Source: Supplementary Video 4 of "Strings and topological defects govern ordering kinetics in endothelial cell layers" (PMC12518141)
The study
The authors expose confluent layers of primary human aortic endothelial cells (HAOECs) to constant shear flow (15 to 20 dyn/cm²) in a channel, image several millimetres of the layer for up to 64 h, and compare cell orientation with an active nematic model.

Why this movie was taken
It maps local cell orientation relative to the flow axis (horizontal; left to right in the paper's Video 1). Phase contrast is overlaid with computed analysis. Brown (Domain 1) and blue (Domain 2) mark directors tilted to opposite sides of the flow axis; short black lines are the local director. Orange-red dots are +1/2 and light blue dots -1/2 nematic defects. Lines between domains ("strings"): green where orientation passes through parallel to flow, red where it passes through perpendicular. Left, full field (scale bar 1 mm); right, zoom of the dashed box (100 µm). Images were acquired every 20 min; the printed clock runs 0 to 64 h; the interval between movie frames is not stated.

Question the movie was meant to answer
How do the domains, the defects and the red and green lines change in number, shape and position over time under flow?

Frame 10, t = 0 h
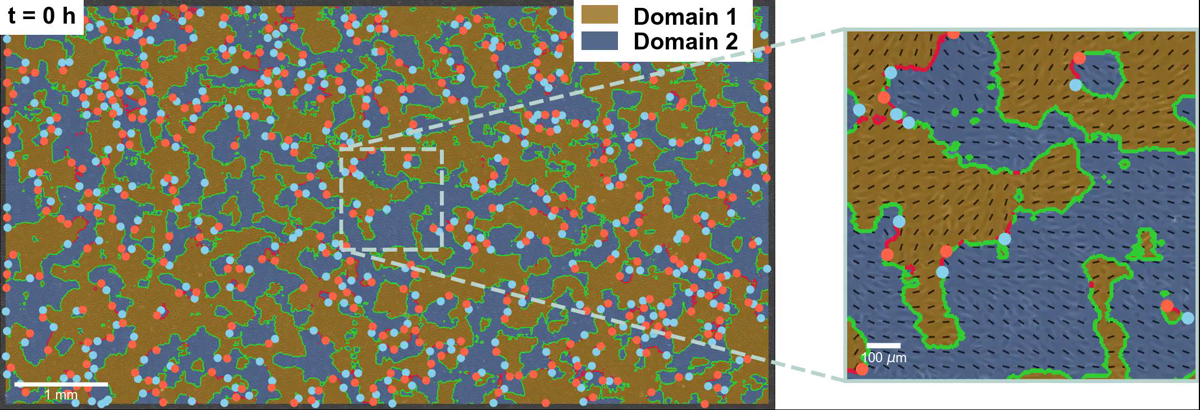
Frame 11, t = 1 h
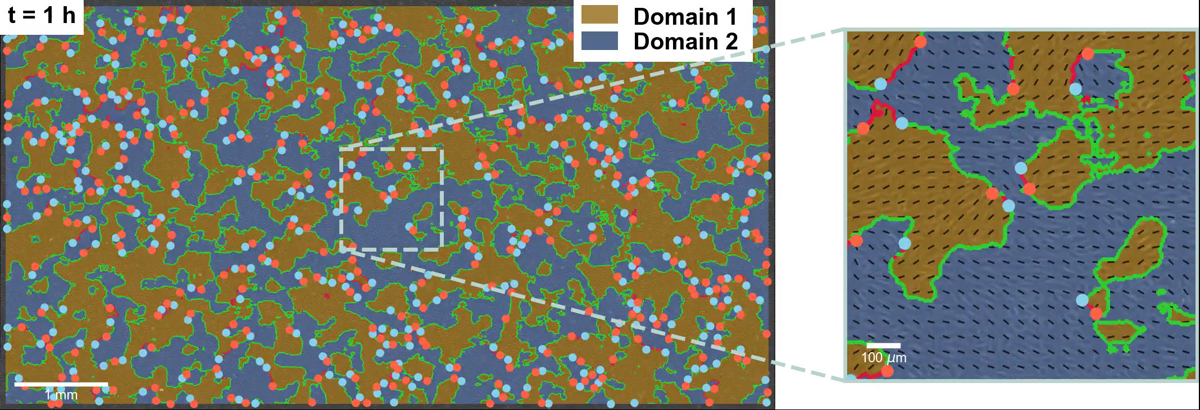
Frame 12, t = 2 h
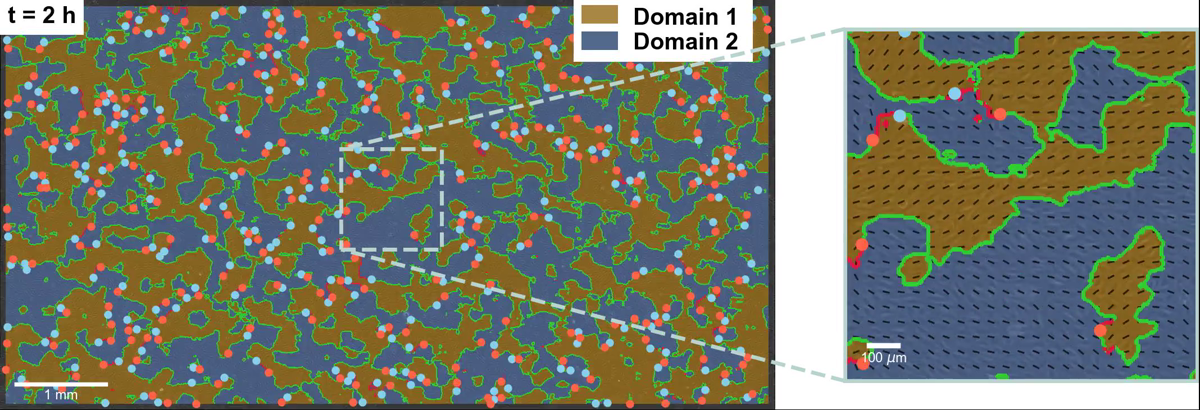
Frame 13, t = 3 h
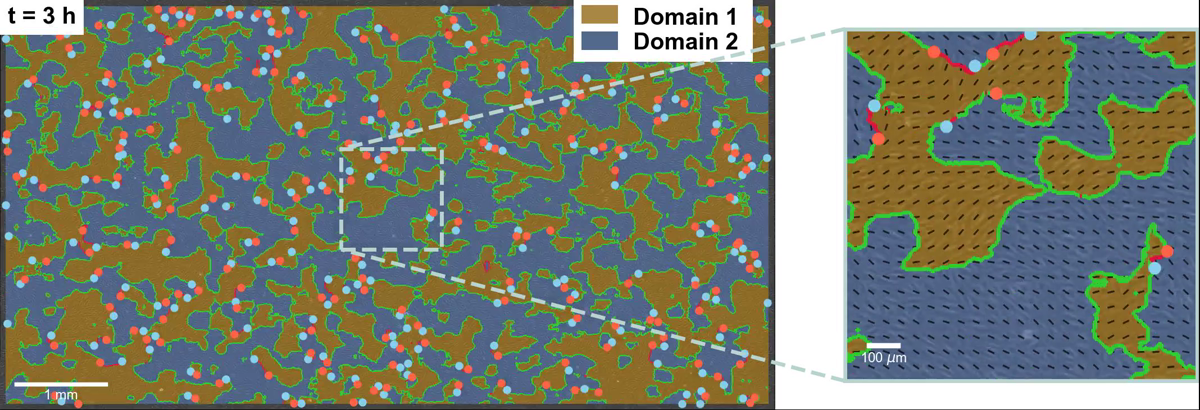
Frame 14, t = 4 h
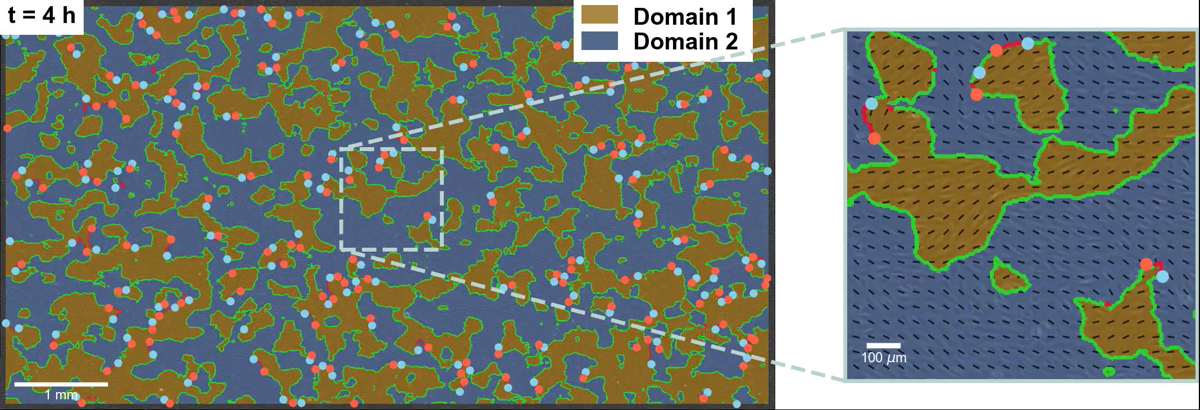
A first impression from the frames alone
Both clearing phases look roughly exponential with similar half-lives, suggesting defects die within bound pairs. From the noted counts, 670 to 140 over 10 h gives a half-life near 4.4 h. Later, about 180, 95, 30, 6 and 2 at 32, 37, 45, 53 and 57 h give roughly 3–5 h. Known: free-defect coarsening by random encounters slows as defects become sparse, closer to a power law. Inference: most losses occur inside short string-linked pairs, so each pair dies at a rate almost independent of density. The mid-movie rise could then be a burst of creation on top of an unchanged removal rate. Counts are approximate and hourly.

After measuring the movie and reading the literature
Defects clear as new pairs stop forming
In one recording of an endothelial sheet under flow, 16-24% of alignment faults were lost per hour from 10 h onward whether many or few remained, and the final clearing came mainly from a collapse in new faults, with a smaller rise in the loss of young ones.

When endothelial cells line up with flow, mismatched patches leave point faults in opposite-sign pairs. The first reader saw the faults clear twice with similar half-lives and proposed that each bound pair dies at a fixed rate, with a creation burst between.

Three tests this needs could not be run: 20 min tracking, independent experiments, and checking that each dying pair sat on a red string. One came out against it: loss per defect was not the same in all phases.

The counts are right. Hourly +1/2 defects fell from 341 to 69 in 10 h, rose to 134, then fell from 120 at 30 h to one at 57 h. Average half-lives are 4.0-4.3 h and 3.8-4.7 h. The first decline slows to 7 h and is not exponential. The second is nearly exponential but accelerates; random meeting of free defects fits far worse.

Tracking separates losses from births. Losses were 168 of 888 defect-hours at 16-24 h, 115 of 571 at 30-37 h, 51 of 261 at 37-45 h and 16 of 69 at 45-53 h, so 16-24% per hour from 10 h on. Late losses scale with number to the power 0.93 (0.80-1.06). At 30-53 h, 127 pairs lost both members and 54 lost one, against 37 joint losses by chance; isolated pairs (71 of 378) die about as often as clustered ones (56 of 259). This supports death within pairs.

Three results cut the other way. At 16-24 h more pairs lost one member (92) than both (84), so flicker or partner exchange is common. At matched age, loss rises after 30 h, for example 56/351 to 35/109 at age 1-2 h; the flat total hides this. And removal was faster early: isolated-pair clearing fell from 38/132 at 5-10 h to 22/176 at 16-24 h. The mid-movie rise thus includes slower removal, although a creation rise up to 1.5-fold is not excluded.

The clearest change is in creation: 41 persisting new pairs in empty area at 16-24 h, 7 at 30-37 h, 2 at 37-45 h. It makes about two thirds of the turn into clearing.

What ends a pair is untested. Orientation is averaged over 130 µm, so pairs may fade below detection, and realignment by flow could erase them. Other experiments' curves, by eye, have different half-lives.

The paper plots the counts, fixed pair distance and annihilation along strings; I found no birth or death rates, with Fig. 3 and six Extended Data figures unopened. Birth-death treatment of defects is known from spiral-wave models.

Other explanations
1. Free defects meeting at random (rate proportional to N^2). About 5% for late clearing: fit worse by 159 AIC and exponent 0.93. Caveat: inside clusters local density may stay constant, which would also give first-order loss; isolated pairs dying equally often argues against this as the sole route. About 30% as a contributor at 0-5 h, exponent 1.2.

2. Analysis scale. The director is averaged over a 130 µm box with threshold |q|>0.1, near the 100 µm pair spacing. A close pair may drop below detection, and constant spacing may partly be the box. About 40% that it contributes substantially. For: 284 (+) and 329 (-) one-frame gaps, fast loss of new tracks, one-sided losses. Against: isolated pairs counted as cleared have nothing nearby for two successive frames.

3. Flow-driven realignment erasing pairs, with first-order loss as a by-product. About 45%, compatible with all counts. For: age-matched loss rises as the sheet orders after 30 h.

4. Tracking failure. Median step is 5.4 px at 0-5 h against 1.4 px at 30-45 h, inflating early loss and births together. It could also hide a real rise in creation at 10 h. About 60% that it accounts for part of the early excess; the proximity count still shows higher isolated-pair loss at 5-10 h.

5. A creation burst over unchanged removal (first reader). About 10%: removal did change. A mix of slower removal and modestly higher creation is the better account of the rise.

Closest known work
PMC12518141 (opened): same data. Same: three-phase counts, bound pairs, annihilation along strings. Left as new: separation of creation from removal, loss exponent, age dependence.

PMC10896354 (opened by keyword): spiral-wave tips in cardiac models as a birth-death process. Same: tracked pairs, roughly exponential lifetimes, creation and annihilation treated separately as power laws of tip density. Differs: excitable-medium simulations, no alignment field or strings. The method of thinking is therefore not new; only its application to flow-aligned cells is.

PMC9652398 (abstract only): continuous generation of defect pairs in a driven passive nematic; not cells, not clearing.

PMC9165505 (abstract only): endothelia under flow compared with nematics in a field; the abstract does not mention defect kinetics.

Four searches, limited to open titles and abstracts, found no defect birth and death rates in a flow-aligned cell layer.

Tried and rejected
Automated -1/2 counts in Video 2 failed because the colour wheel and cyan map matched the dot colour; only its +1/2 dots were used. In Video 4, -1/2 counts kept residue from the dashed zoom lines after masking, so late half-lives use +1/2 dots; late partner statistics inherit a little of this. The estimate without gap closing overstated turnover. Proximity-based clearing before 5 h is unreliable because random positions already have 46-81% coverage. Native 20-min tracking was impossible: both overlay movies are hourly. My earlier wording that pairs die at steady odds and that death stayed level was withdrawn after summing loss by age.

